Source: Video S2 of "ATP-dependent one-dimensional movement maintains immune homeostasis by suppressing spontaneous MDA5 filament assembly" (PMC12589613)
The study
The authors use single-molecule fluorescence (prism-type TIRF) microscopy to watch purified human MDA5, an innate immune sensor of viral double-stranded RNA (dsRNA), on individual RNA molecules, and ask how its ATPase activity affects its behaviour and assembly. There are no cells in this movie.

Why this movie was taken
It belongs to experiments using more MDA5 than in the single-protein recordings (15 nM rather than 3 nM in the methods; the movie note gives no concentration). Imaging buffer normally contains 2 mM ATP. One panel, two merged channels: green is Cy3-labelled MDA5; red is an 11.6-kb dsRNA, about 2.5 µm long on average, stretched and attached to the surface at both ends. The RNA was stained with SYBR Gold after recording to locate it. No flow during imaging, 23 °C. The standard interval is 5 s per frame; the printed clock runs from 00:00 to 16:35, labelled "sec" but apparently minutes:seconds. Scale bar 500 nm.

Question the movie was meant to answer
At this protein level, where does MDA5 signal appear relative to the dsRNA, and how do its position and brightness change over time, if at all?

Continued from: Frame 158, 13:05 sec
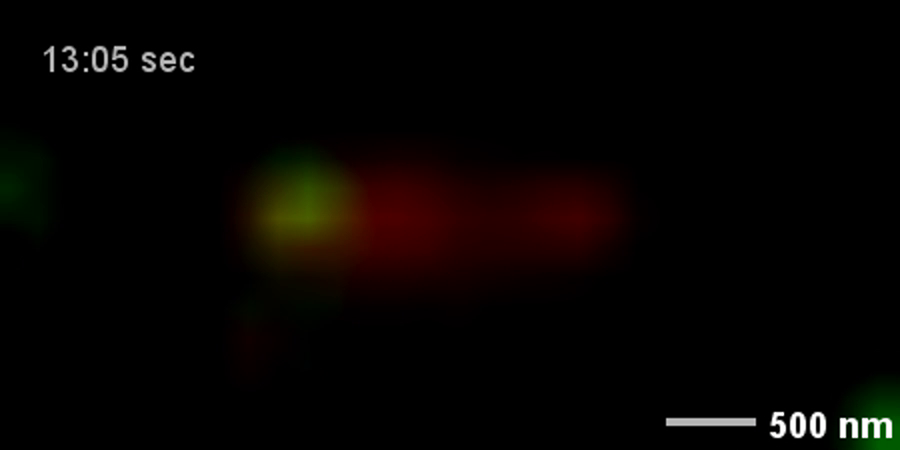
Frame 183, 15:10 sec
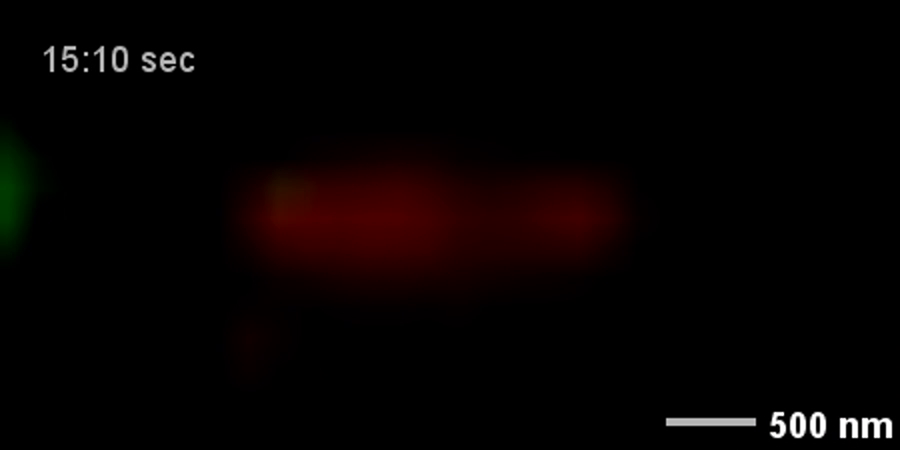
MDA5's labelled cluster on the duplex has almost disappeared, ending a stay of about eleven minutes. The fall is not smooth: the Cy3 signal rebounds by 13:45, probably through new arrivals or dyes blinking back on, then weakens, nearly vanishing at 14:15 and returning at 14:25, and fades again by 14:50. It is last continuously present at 14:55, blank at 15:00-15:05, and flickers on once more as a trace at 15:10. Staged loss fits several molecules releasing one or a few at a time without enough replacement, perhaps helped by ATP hydrolysis, and the final on-off flicker suggests very few labelled molecules; bleached MDA5 could still be bound unseen. The duplex itself did not detach, since SYBR Gold located it after the recording.

The rest of the track stays bare, so MDA5 has not visibly spread. Its last signal lies only 0.1-0.2 µm from the nearer RNA end, within the optical limit, so release at the end is possible but cannot be resolved.

Off the RNA, the distant patch vanishes between 14:25 and 14:30, while the one beyond the nearer end persists and brightens at 14:45-14:50, arguing against a general loss of illumination or focus.

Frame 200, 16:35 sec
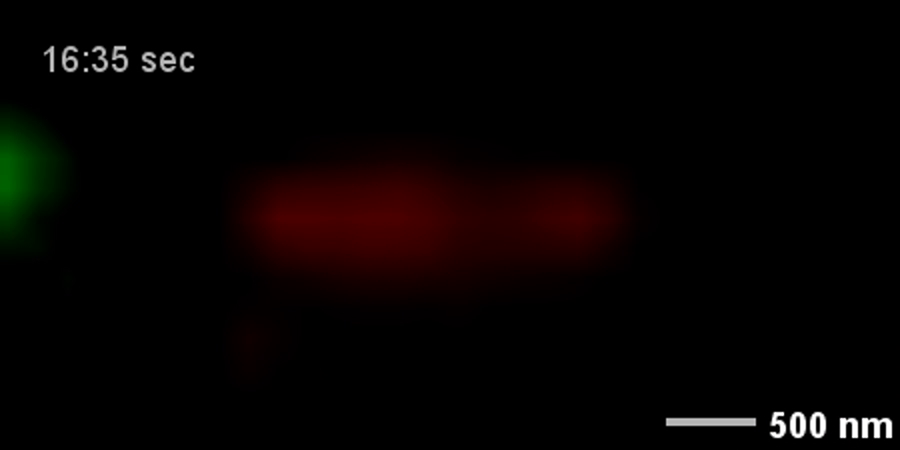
MDA5 leaves no visible Cy3 signal on the duplex: the trace near the RNA end at 15:10 is gone by 15:25, and the track looks bare through 16:35. No replacement cluster appears, but the first took almost four minutes to appear, so a 70 s gap is unsurprising if nucleation is slow. Bleached MDA5 could still be bound unseen.

Beyond the nearer RNA end, the off-RNA patch brightens to about 16:05-16:25 and then dims, so Cy3 is still being excited and detected. It is cut off by the field edge, leaving its substrate and full size unknown.

Taken together, MDA5 appeared at one site, built up, persisted and faded without visibly coating the RNA. While it grew it drifted steadily toward one end, then slowed as it came within about 0.35 µm of that end; the whole displacement is roughly 0.55 µm. Patches on the glass held their places, so the stage did not carry it. Slow, possibly ATP-driven movement is therefore plausible, though biased gain and loss or RNA motion remain possible.

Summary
MDA5 encloses dsRNA with its helicase and C-terminal domains, and in earlier work it stacked into filaments that ATP hydrolysis remodels (PMC6310684, PMC10909783). Here the 2.1 µm duplex stayed bare for nearly four minutes, in line with the slow nucleation step seen for MDA5 in magnetic tweezers (PMC13036495). A weak Cy3 signal appeared at 03:50 about 40% of the way from one end and was continuously present from 04:55. Until about 06:30 it was no brighter than patches on the glass; then it grew, passing twice its 07:20 light by about 08:50 and peaking at 09:10-09:35. From about 08:00 to 11:50 its centre sat at the brightest level the movie can display, so true brightness is underestimated and the flat peak is not a biological plateau. Several MDA5 molecules probably gathered there, helped by contacts with protein already bound, though their number is uncalibrated. While growing, the spot drifted from about 0.7 to 0.35 µm from the nearer RNA end, then slowed. Its light declined after 09:35, faster after 11:30, with rebounds at 12:40 and 13:45; the last continuous signal was at 14:55, with a trace at 15:10. Release and bleaching could both contribute. Other Cy3 patches came and went off the RNA, several at one recurring place, probably MDA5 on the glass.

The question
MDA5 appears mainly as one compact spot on the duplex, never as a visible coat. Between 05:40 and 14:55 the spot moves about 0.55 µm toward one end: about 1.5 nm/s until 09:20, and about 0.6 nm/s or less afterwards. The steps are small and mostly in one direction, and glass-bound patches stay in place, so this is not stage drift. Its brightness rises to about 09:35 and then declines to nothing, with little or no steady plateau. The movie answers location and brightness trend clearly, and movement only partly: biased gain and loss, or RNA motion, could mimic it, and ATP dependence is untested. The frames at 05:35, 07:20, 09:10, 11:00 and 16:35 show the sequence.

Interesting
First, MDA5 built up while moving, without leaving visible signal behind, and slowed at about the time it was largest. In the companion recording of a moving MDA5 on another RNA, the spot travels about 1.2 µm at about 4.6 nm/s with fairly steady brightness and vanishes near an RNA end. The growing cluster here is about three times slower at its fastest, so assembly may impede movement; the anchored end could equally have slowed it, and two molecules are no statistics. Confidence is moderate to high for the displacement, low for the mechanism. Kymographs of many RNAs, with ATP, without ATP and with an ATPase-dead mutant, plus two-colour MDA5, would test it.

Second, most labelled MDA5 was lost while the spot sat within 0.3 µm of the RNA end. The end or its anchor might promote release, or bleaching may simply have caught up. Confidence is low. Lower laser power, step counting and RNAs of different lengths would separate these.

Third, a weak Cy3 signal flickered near the stray RNA patch, mostly while the main cluster was present, and sometimes merged with it. MDA5 might contact a second RNA, but independent binding nearby or optical blur is as likely. Confidence is very low. Adding a second, differently labelled dsRNA would test for true bridging.

